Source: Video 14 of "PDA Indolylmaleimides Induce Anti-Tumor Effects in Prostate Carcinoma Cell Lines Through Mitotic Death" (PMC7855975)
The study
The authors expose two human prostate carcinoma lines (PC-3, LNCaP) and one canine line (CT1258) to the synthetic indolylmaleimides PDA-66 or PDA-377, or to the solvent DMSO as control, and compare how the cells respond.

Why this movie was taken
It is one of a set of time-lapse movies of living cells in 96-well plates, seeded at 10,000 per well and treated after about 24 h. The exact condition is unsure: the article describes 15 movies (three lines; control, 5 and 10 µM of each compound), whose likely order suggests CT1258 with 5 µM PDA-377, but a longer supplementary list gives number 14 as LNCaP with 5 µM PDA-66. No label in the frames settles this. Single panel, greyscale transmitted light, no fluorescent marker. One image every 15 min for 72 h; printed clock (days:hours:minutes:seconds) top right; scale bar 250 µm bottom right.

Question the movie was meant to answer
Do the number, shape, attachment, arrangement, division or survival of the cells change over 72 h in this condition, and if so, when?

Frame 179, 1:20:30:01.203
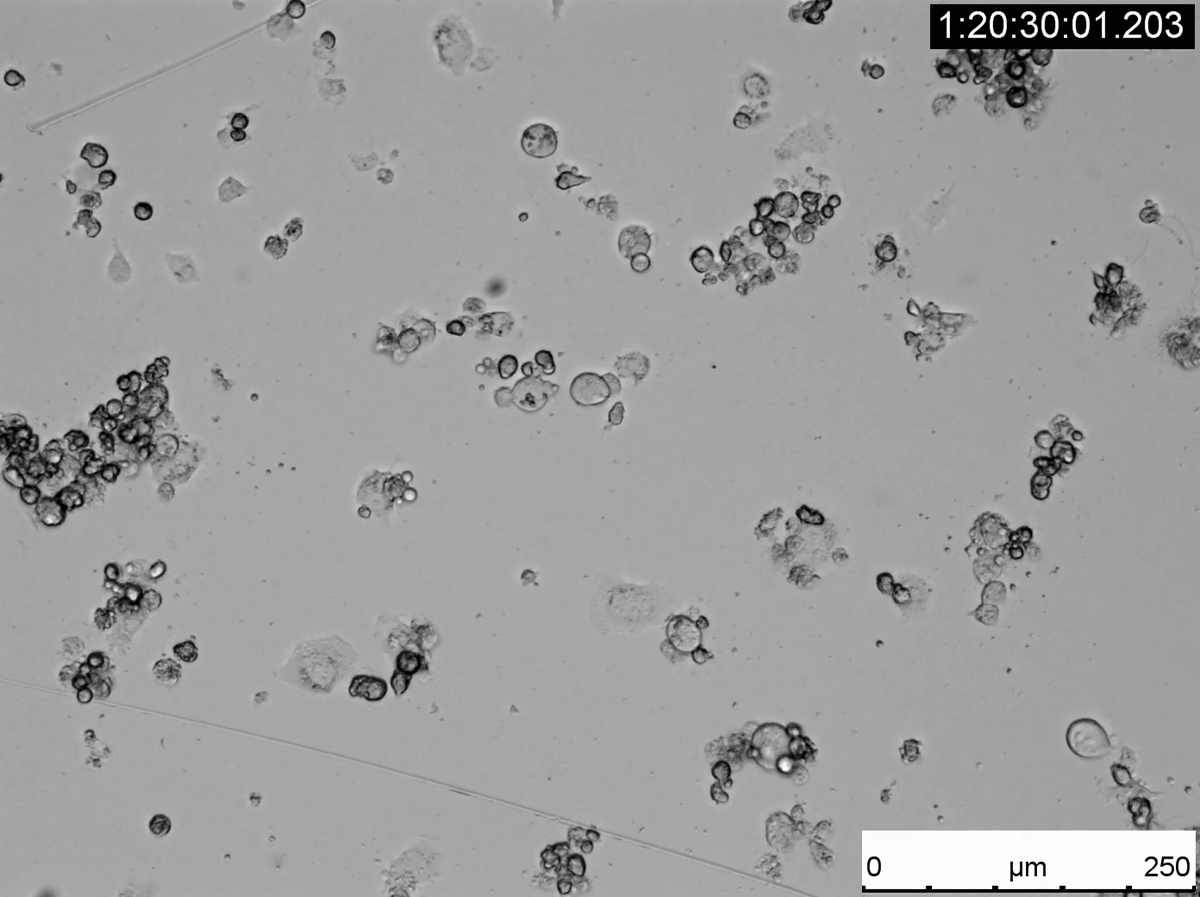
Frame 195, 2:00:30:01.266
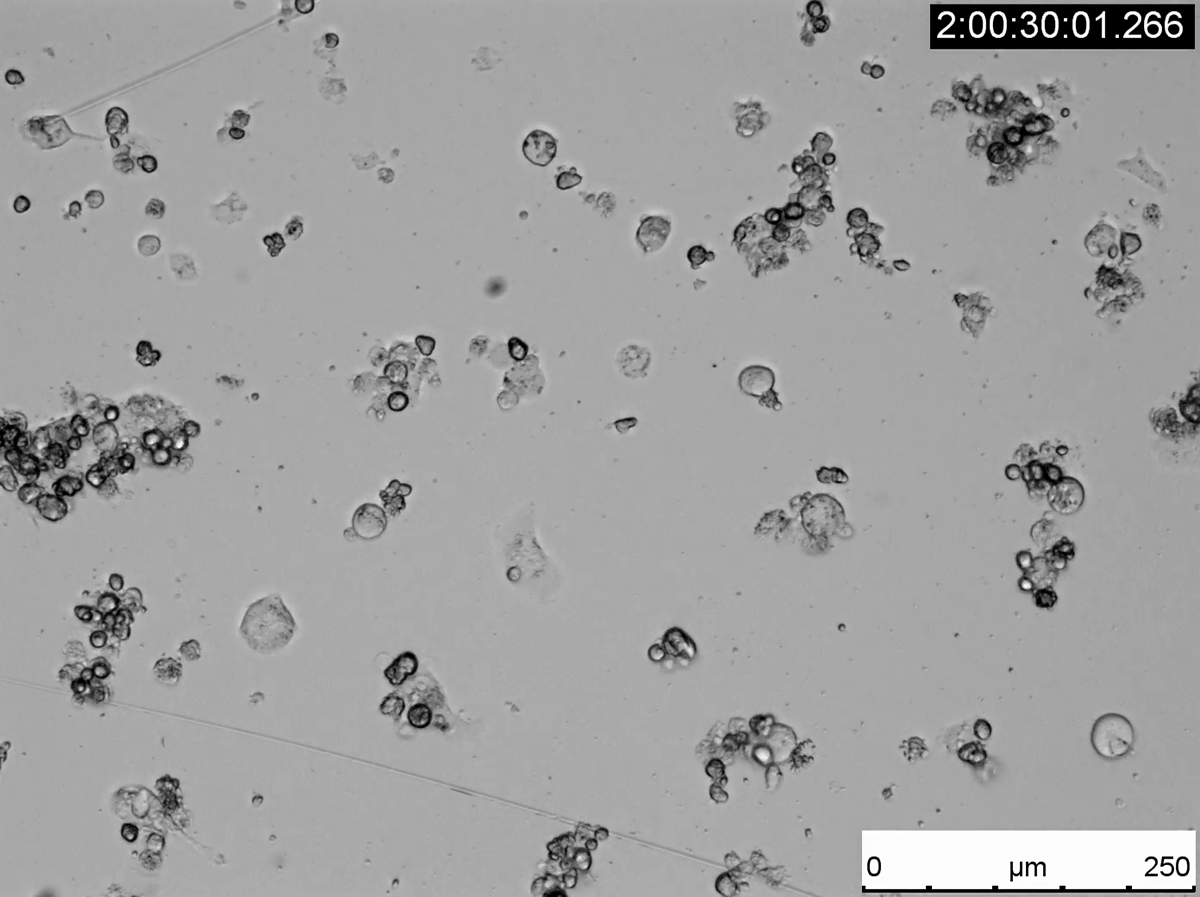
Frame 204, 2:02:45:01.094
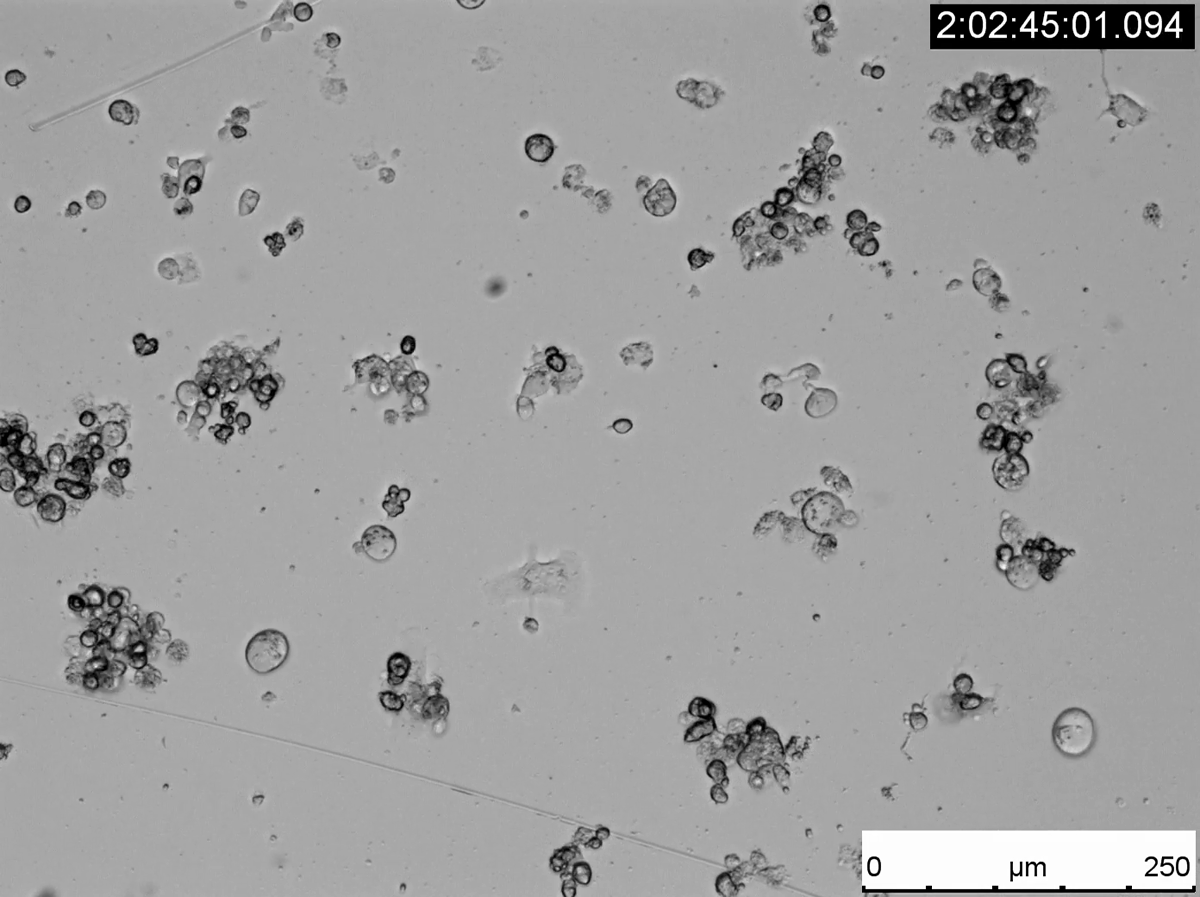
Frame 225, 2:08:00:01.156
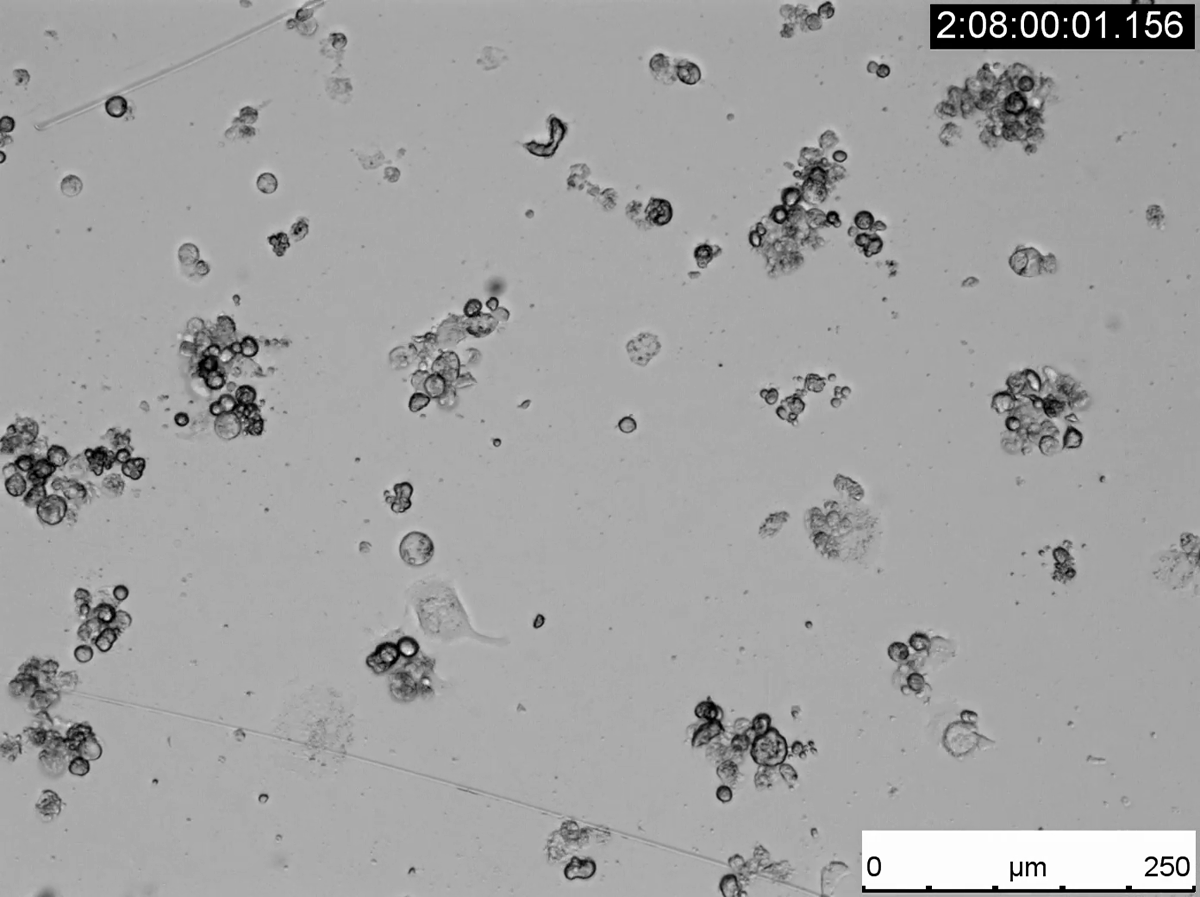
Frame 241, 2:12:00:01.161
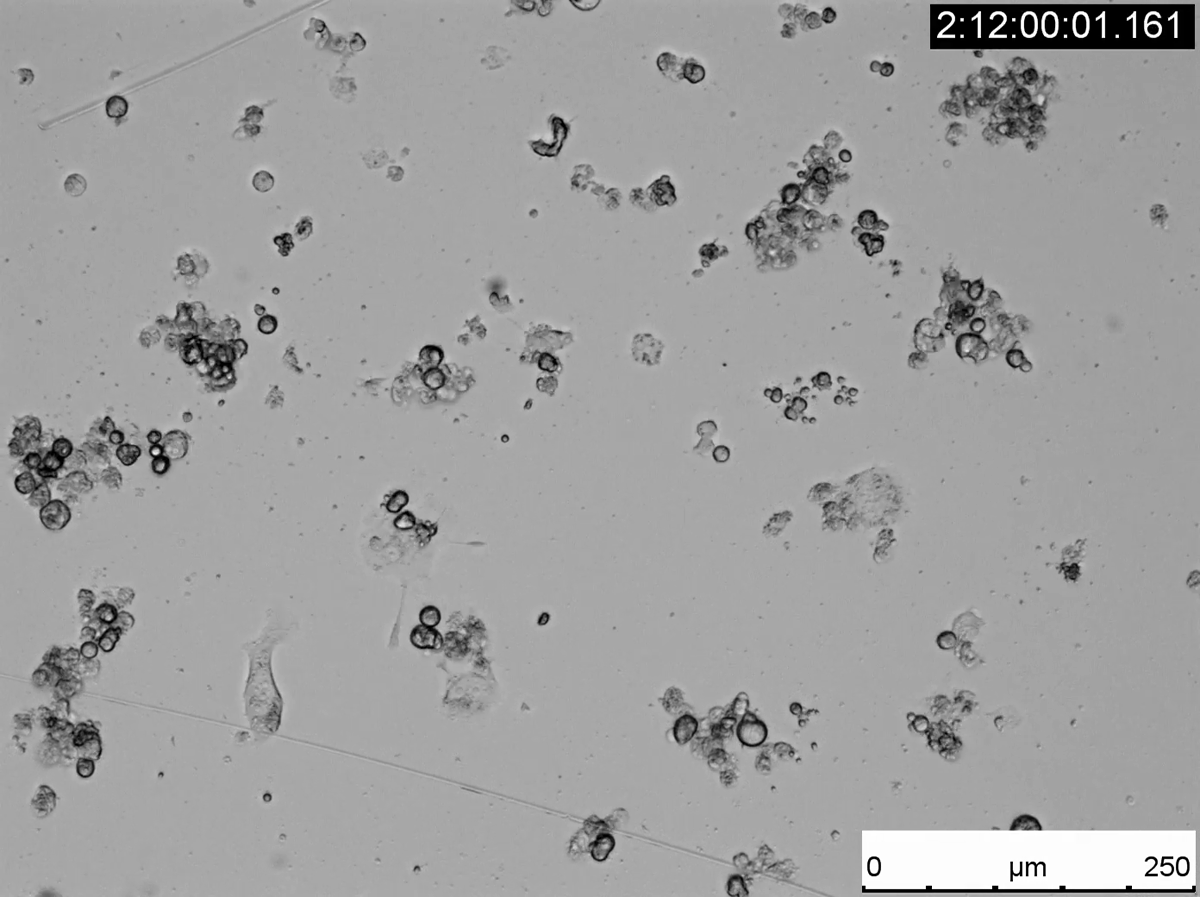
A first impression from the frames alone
Neighbouring held cells take opposite fates: about 11 h round then death, about 4 h round then escape. Seen: the cell beside the vesicular corpse is round by about 45.25-46.5 h, stays undivided in sampled frames to about 57.25 h, then lobes and becomes dark bodies by 58.75 h. The giant nearby is round from 48.75 h, pinches at 52.5 h and is flat by 54.25 h, then crawls for hours. Established in other arrested cells: slippage and death compete, and hold length varies cell to cell. Inference: here the longer hold went with death and the shorter with survival, in one well at the same time. Two cells cannot show a rule, but linking the early and late notes makes it a traceable pair.

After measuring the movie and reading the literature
Two round cells: one dies, one flattens
In one well of cancer cells, a cell that stayed round for about 12 hours died, while a larger neighbour, round for about 5 hours, pinched, failed to divide, flattened and crawled on; other cells nearby show that a short round time does not ensure survival.

No test of cause was possible: the movie has no chromosome, cyclin or death marker, and no labelled control was measured. What can be settled is what the two cells did, and whether their neighbours agree.

The observation stands. The sphere becomes fully round at 45.25 h, stays one cell until 57.25 h, lobes at 57.5 h and breaks into dark bodies. A continuous track excludes replacement. Its hold is 12 h. It had partly rounded and spread again just before, and a motile cell touched it when it died.

The giant is round at 48.75 h, elongates, furrows at 52.25-52.5 h, blebs violently, becomes one sphere again for about an hour, and is flat at 54.25 h. The pinch is thus one step of a division that failed and reversed. The cell crawls for about ten hours before meeting a cluster.

Seven largely isolated holds could be read in this movie. Four re-spread, after 4.25, 5.25, 5.5 and 5.75 h. Three died without re-spreading, after about 6.5, 12 and 17 h. The order agrees with the lead, but two cells argue against a rule. Another giant died after only about 6.5 h. And the corpse beside the sphere was itself an escaper, dying about five hours after it spread. Early exit also shortens a hold by definition, and cells in clusters were lost. Video 15 gave one hold of about 8.5 h that furrowed and then died, and no pair.

Whether the holds are mitotic is inferred. At matched contrast, nuclei are plain in one round cell, absent when that cell rounds again, and not seen in the sphere over 12 h. This favours arrest for the sphere. Against it, the paper's Figure 1 shows round multinucleated cells with intact nuclei in CT1258, possibly the line filmed here.

The source paper's Figure 2 already shows both fates in PC-3 cells, including parts that merge again, and its text discusses slippage and later death. It gives no hold-time analysis. Single-cell work on tubulin-inhibiting indoles reports the same set of fates, and random competition between slippage and death is established. What is left as new is the frame-timed pair.

Verdict: a sound observation of a known kind, corrected in timing and sequence. Hold length as the cause of fate is not supported.

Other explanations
1. Sphere was a detached or sick multinucleated interphase cell: 30%. For: Figure 1, earlier re-spreading, clumping granules, corpse contact. Against: no nuclear ring, steady circle for 12 h.
2. Hold length causes fate (death timer): 8%. For: the 4 escapes (4.25-5.75 h) are all shorter than the 3 deaths (6.5-17 h). Against: nearly touching ranges (5.75 and 6.5 h), escaper 33 dying later, cells chosen after the fact, clusters lost.
3. Size or ploidy decides fate: 7%. For: the giant survived (area about 2,050 against 1,280 px). Against: giant 54 (Hough radius 21 px against 19) died.
4. Touching cell killed or engulfed the sphere: 10%. For: contact from about 227, lobing at 231, remains stay on that cell. Against: one case; the sphere had corpse contact for hours without dying.
5. Identity swap, splice or drift: under 3%; start and end frames viewed one by one, track continuous.

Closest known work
Nearest: PMC5386718 (passages opened). Tubulin-inhibiting indoles in HeLa: death in mitosis, aberrant division followed by fusion, re-adhesion without segregation, and death in the next interphase. Same fates, with chromosome markers; differs in line and compounds. Left as new here: only the frame-timed pair in this movie.
PMC7855975 (source, opened): both fates, no durations.
PMC3006339 (passages opened): slippage and death compete stochastically and independently; longer holds, other drug.
PMC5997697 (passages opened): hold durations by fate in RKO; death and slippage rates both rise with arrest length.
PMC7893169 (passages opened): mitosis duration and death in mitosis, post-mitotic death or survival under paclitaxel.
PMC4868679, PMC12832742, PMC9520339: search listing only, not opened.

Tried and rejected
Circle tracking over frames 90-289 finds both cells (positive control) but breaks in clusters, counts corpses and cannot tell round interphase cells from mitotic ones; frames 1-89 were not tracked. No survival curve was fitted. Tracks 20, 23, 38 and 46-48 were excluded for cluster contact, 40 for an unclear end. Area tracing failed on the sphere whenever it touched other bodies, so its death time rests on viewed frames. Video_15's most isolated circles were mainly static corpses or cells with visible nuclei. Searches on the compound and on furrow regression did not return this pair.

